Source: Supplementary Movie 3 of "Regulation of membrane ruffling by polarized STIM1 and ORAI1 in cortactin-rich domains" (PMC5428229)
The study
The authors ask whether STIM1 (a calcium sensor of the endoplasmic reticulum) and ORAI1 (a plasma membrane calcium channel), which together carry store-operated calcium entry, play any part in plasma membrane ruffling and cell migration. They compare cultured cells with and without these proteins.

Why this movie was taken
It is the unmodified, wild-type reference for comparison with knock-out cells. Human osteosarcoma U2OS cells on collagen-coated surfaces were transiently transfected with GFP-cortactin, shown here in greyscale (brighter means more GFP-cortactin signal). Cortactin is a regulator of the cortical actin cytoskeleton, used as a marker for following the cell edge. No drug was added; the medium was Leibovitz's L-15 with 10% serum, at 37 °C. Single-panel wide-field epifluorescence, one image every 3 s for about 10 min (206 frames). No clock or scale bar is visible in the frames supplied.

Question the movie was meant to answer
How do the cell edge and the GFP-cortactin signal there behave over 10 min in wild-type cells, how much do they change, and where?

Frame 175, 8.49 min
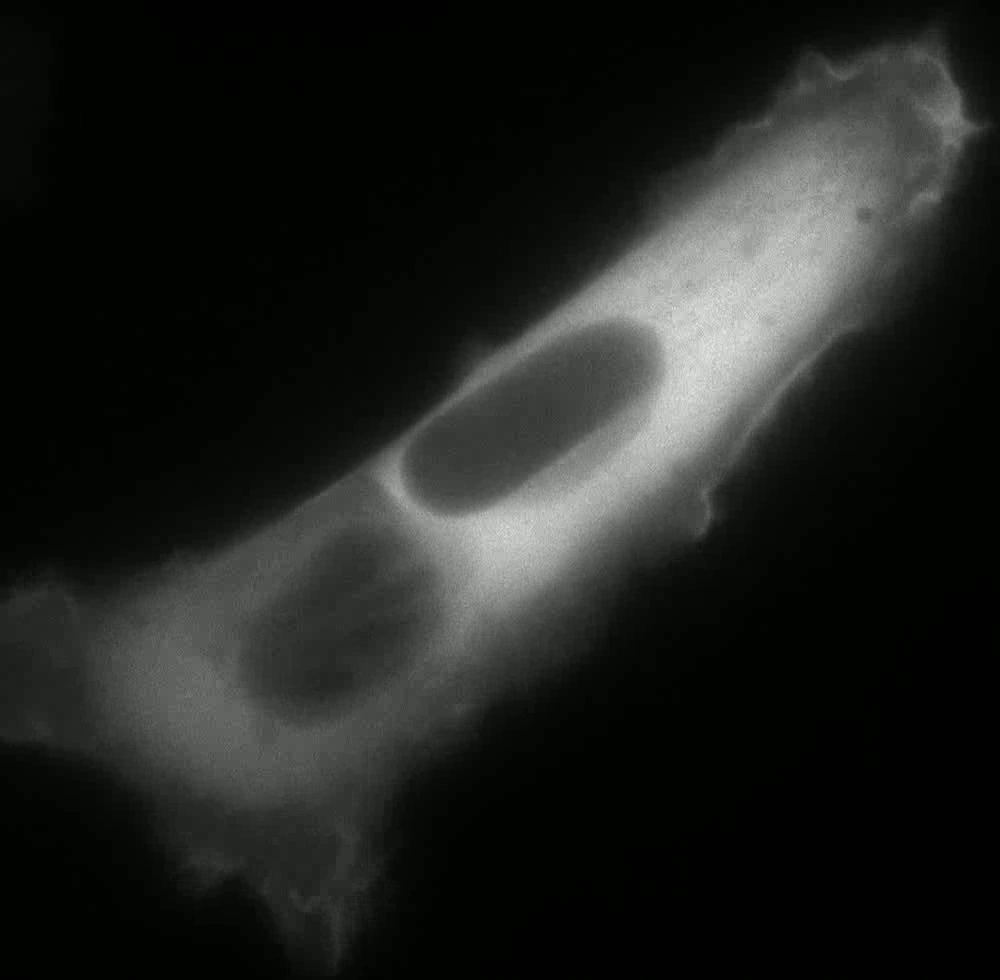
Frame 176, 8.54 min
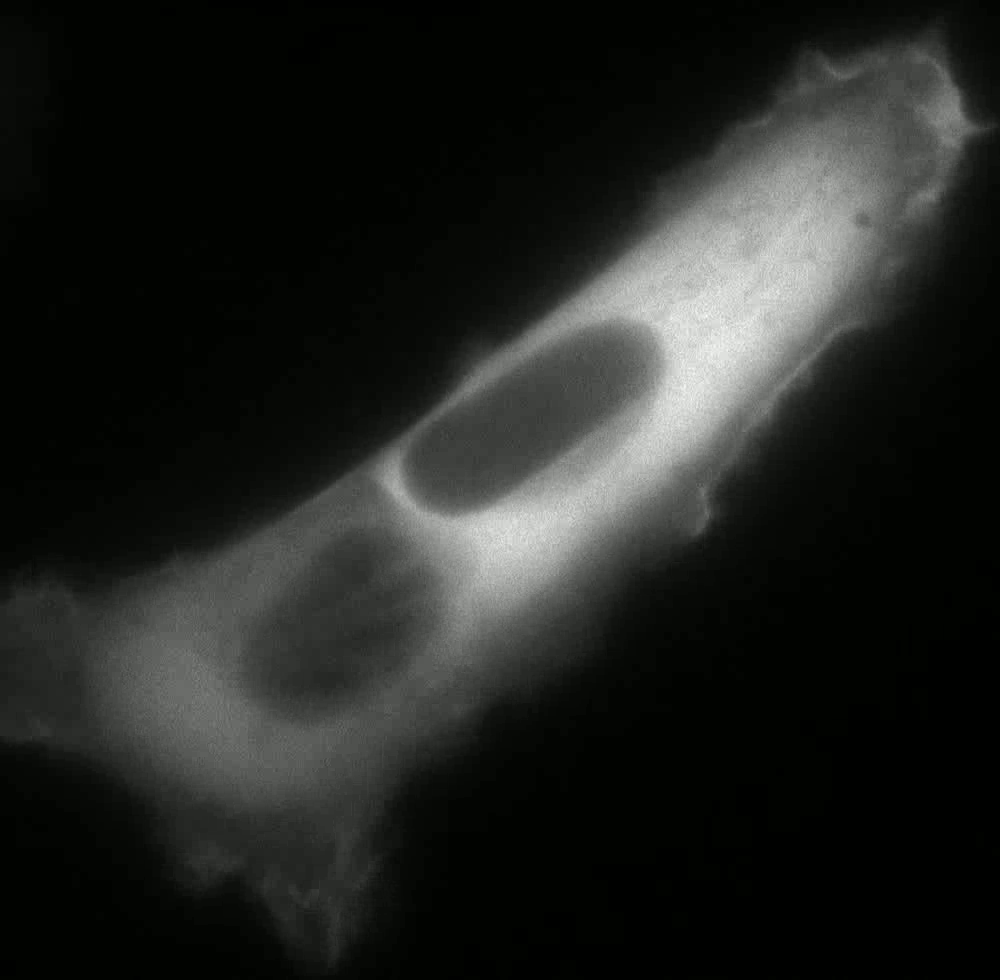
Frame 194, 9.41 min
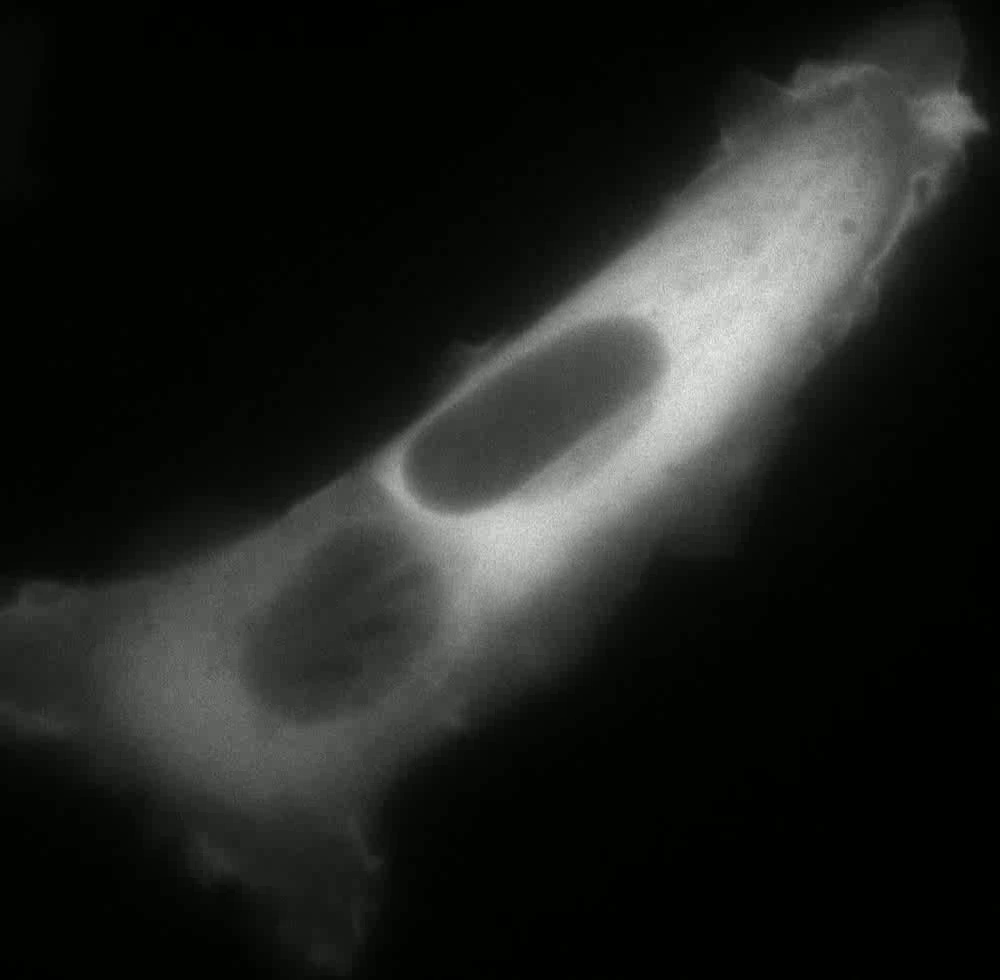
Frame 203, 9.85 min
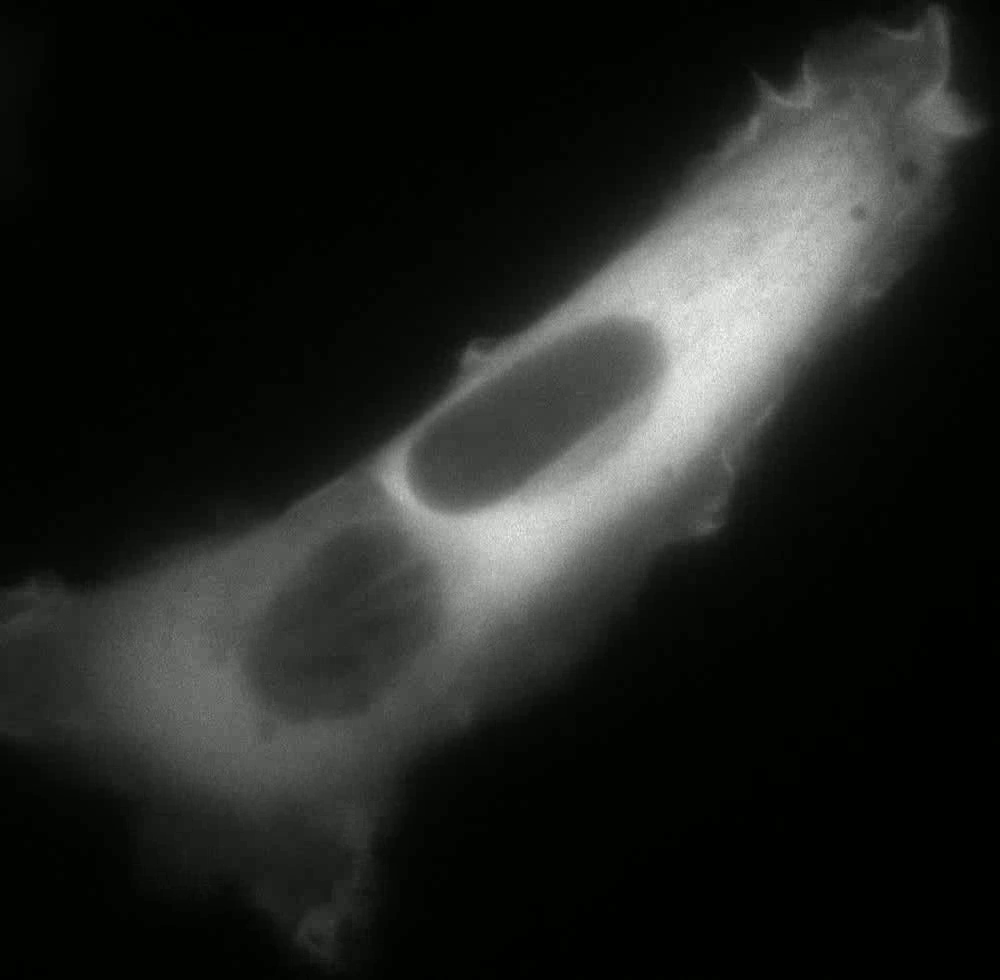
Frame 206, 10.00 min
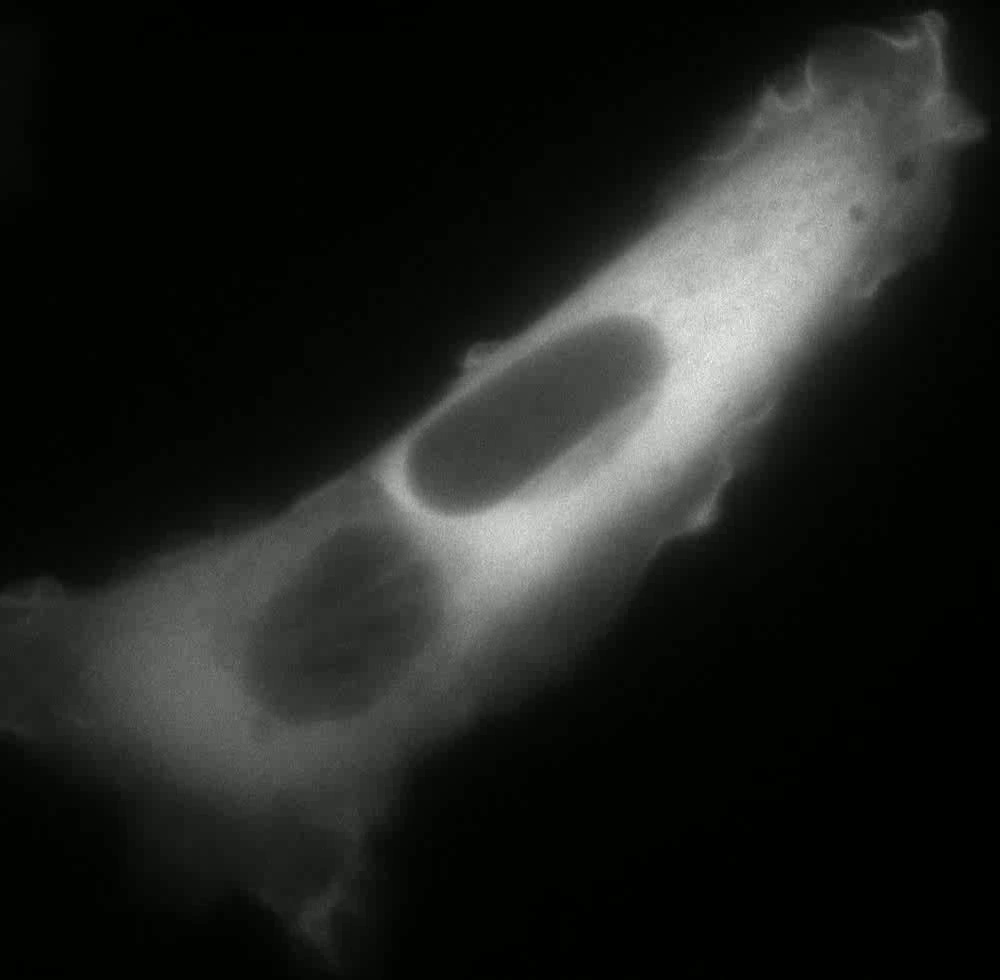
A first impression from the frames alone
A small cortactin ring loses its wall but leaves a round dark body that moves inside the edge: a possible single macropinosome birth. Frames: a cortactin line curls into a small ring with a dark centre by about 8.8 min. The ring is clear at 9.12 and 9.41 min, its bright wall is lost by about 9.7 min, and the dark centre persists at 9.71, 9.85 and 10.00 min as a round, fairly large spot slightly further inside the edge. Established knowledge: macropinosomes form from closing ruffles and usually shed their actin coat after closure. Inference: cortactin is lost at or after sealing. Other rings here (the dimmer cell's lobe, 7.9-8.2 and 9.7-10.0 min) open without leaving a spot, so persistence of a dark centre separates two outcomes. The background does not mention macropinocytosis, although an effect on ruffling could also alter fluid uptake in the knock-outs.

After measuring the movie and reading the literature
Cortactin ring leaves a drinking-vesicle-like body in cell
In one untreated bone-cancer cell, one small loop in the ruffling edge was seen to become a dark body about 1.8 micrometres wide that moved inward as its bright cortactin wall faded, which looks like a cell trapping a gulp of outside fluid, although neither closure nor fluid uptake was tested.

The tests that would settle this - trapped dye, a membrane or PI(3)P marker, a sealing assay, optical sections - cannot be run on this movie. What can be said concerns one event in one cell.

That event is real. Below the tip of the brighter cell a cortactin fold becomes a loop at frames 181-184, stands as a clear ring until about 195, then loses its bright wall and leaves a dark body to the last frame. Backward tracking gives one path, about 40 px inward. The wall falls from about 100 to 85 grey levels between frames 192 and 196 (about 12 s), and the outer side, unresolved before 193, becomes bounded. Drift, repeated frames and saturation do not explain it. The body is about 1.8 um wide if the Fig. 4b bar applies.

Several measurements are less kind. The minimum is shallow at 181-186; much of its relative darkening is brighter cytoplasm around it; the outline is less even again in the last two frames; part of the growing edge distance is the edge advancing.

A second dark body, missed by the first reader, lies beside the same tip at frame 1 and moves inward for 10 min. Its birth is unseen, its rim loss is not clean, and the automatic detector broke its track once. It shows only that such bodies can last in this cell.

A nascent macropinosome remains the best reading (about 75%). The proposed refutation, disappearance when the fold flattens, did not occur in the 18-24 s left. An open pit is the main rival. The neighbouring cortactin line fades in the same frames, so coat shedding after closure cannot be told from the ebb of the ruffle. Of the two other rings named by the reader, one breaks up and one is still present when the movie ends.

None of five other movies shows a clear repeat, including the two rescues, but the search is weak for short events. No genotype difference can be claimed.

The paper uses this cell in Fig. 4b for edge kymographs, an intensity trace and STICS; nothing on macropinocytosis was found in the passages or legends returned. The process itself is well known, nearest in PMC8590015, where macropinosomes seal, lose an actin coat and are pushed inward (also 28, 34, 35). What remains new is one instance seen with GFP-cortactin in a serum-fed U2OS cell, and a practical prompt to count dextran uptake beside ruffling.

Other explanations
(1) Open cup, pit or gap between folds still connected to the outside: about 15%. For: wide-field cannot show closure, and the centre never falls near background (58 against about 7). Against: it does not refill as the fold fades (199-206) and it moves inward. (2) A pre-existing dark vacuole uncovered or outlined by a passing ruffle: about 8%. For: the track is weakest at 181-186, and broad darker pockets exist near the tip at 170-178. Against: no distinct round body is seen at this place before the loop, by eye only, not measured; the older body is separate. (3) Focus change or compression: about 2%. Against: no drift, a stable older body beside it. (4) For cortactin loss alone: ebb of the whole ruffle versus shedding after closure; not separable here, about 50:50.

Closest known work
Nearest, opened: PMC8590015. In RPE1 cells, actin-coated macropinosomes emerge from ruffles, seal (pH-based scission assay), lose the Lifeact/FilaminA coat and are squeezed inward; the short Phafin2 phase lasts about 40 s. Same: order of events and timescale. Differs: other cell, other markers, often HGF, and sealing was tested. Also opened: PMC8236918, COS-7, LifeAct and CYRI-A coincide about 54 s before both fall; PMC4689489, fibroblasts + PDGF, ruffle to curved ruffle to cup to closure to inward movement; PMC8355319, macrophages, fold-over and ruffle collision, failed ruffles collapse. Not opened, abstracts only: PMC4179697, PMC4472846. What is left as new: only that one such event is visible with GFP-cortactin in a serum-fed U2OS cell; no such report turned up in a limited search. A STIM1/ORAI1 and macropinocytosis search gave no direct hit beyond the source paper.

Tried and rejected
Two detector runs with worker processes printed nothing and were redone serially. A genotype comparison was rejected: the hits viewed were edge notches or gaps (Movies 4-6) or irregular deep organelles (Movie 7), and rescue movies gave no births either. The reader's contrast with other rings is only partly supported: the lobe ring at 164-170 breaks up with no clear lasting body up to 170, while the later one (198-206) is still compact when the movie ends. Movie 8 (ORAI1-GFP) shows edge loops and bright internal spots, but no loop was followed to a vesicle. Movies 1-2 were not opened (five-movie limit).

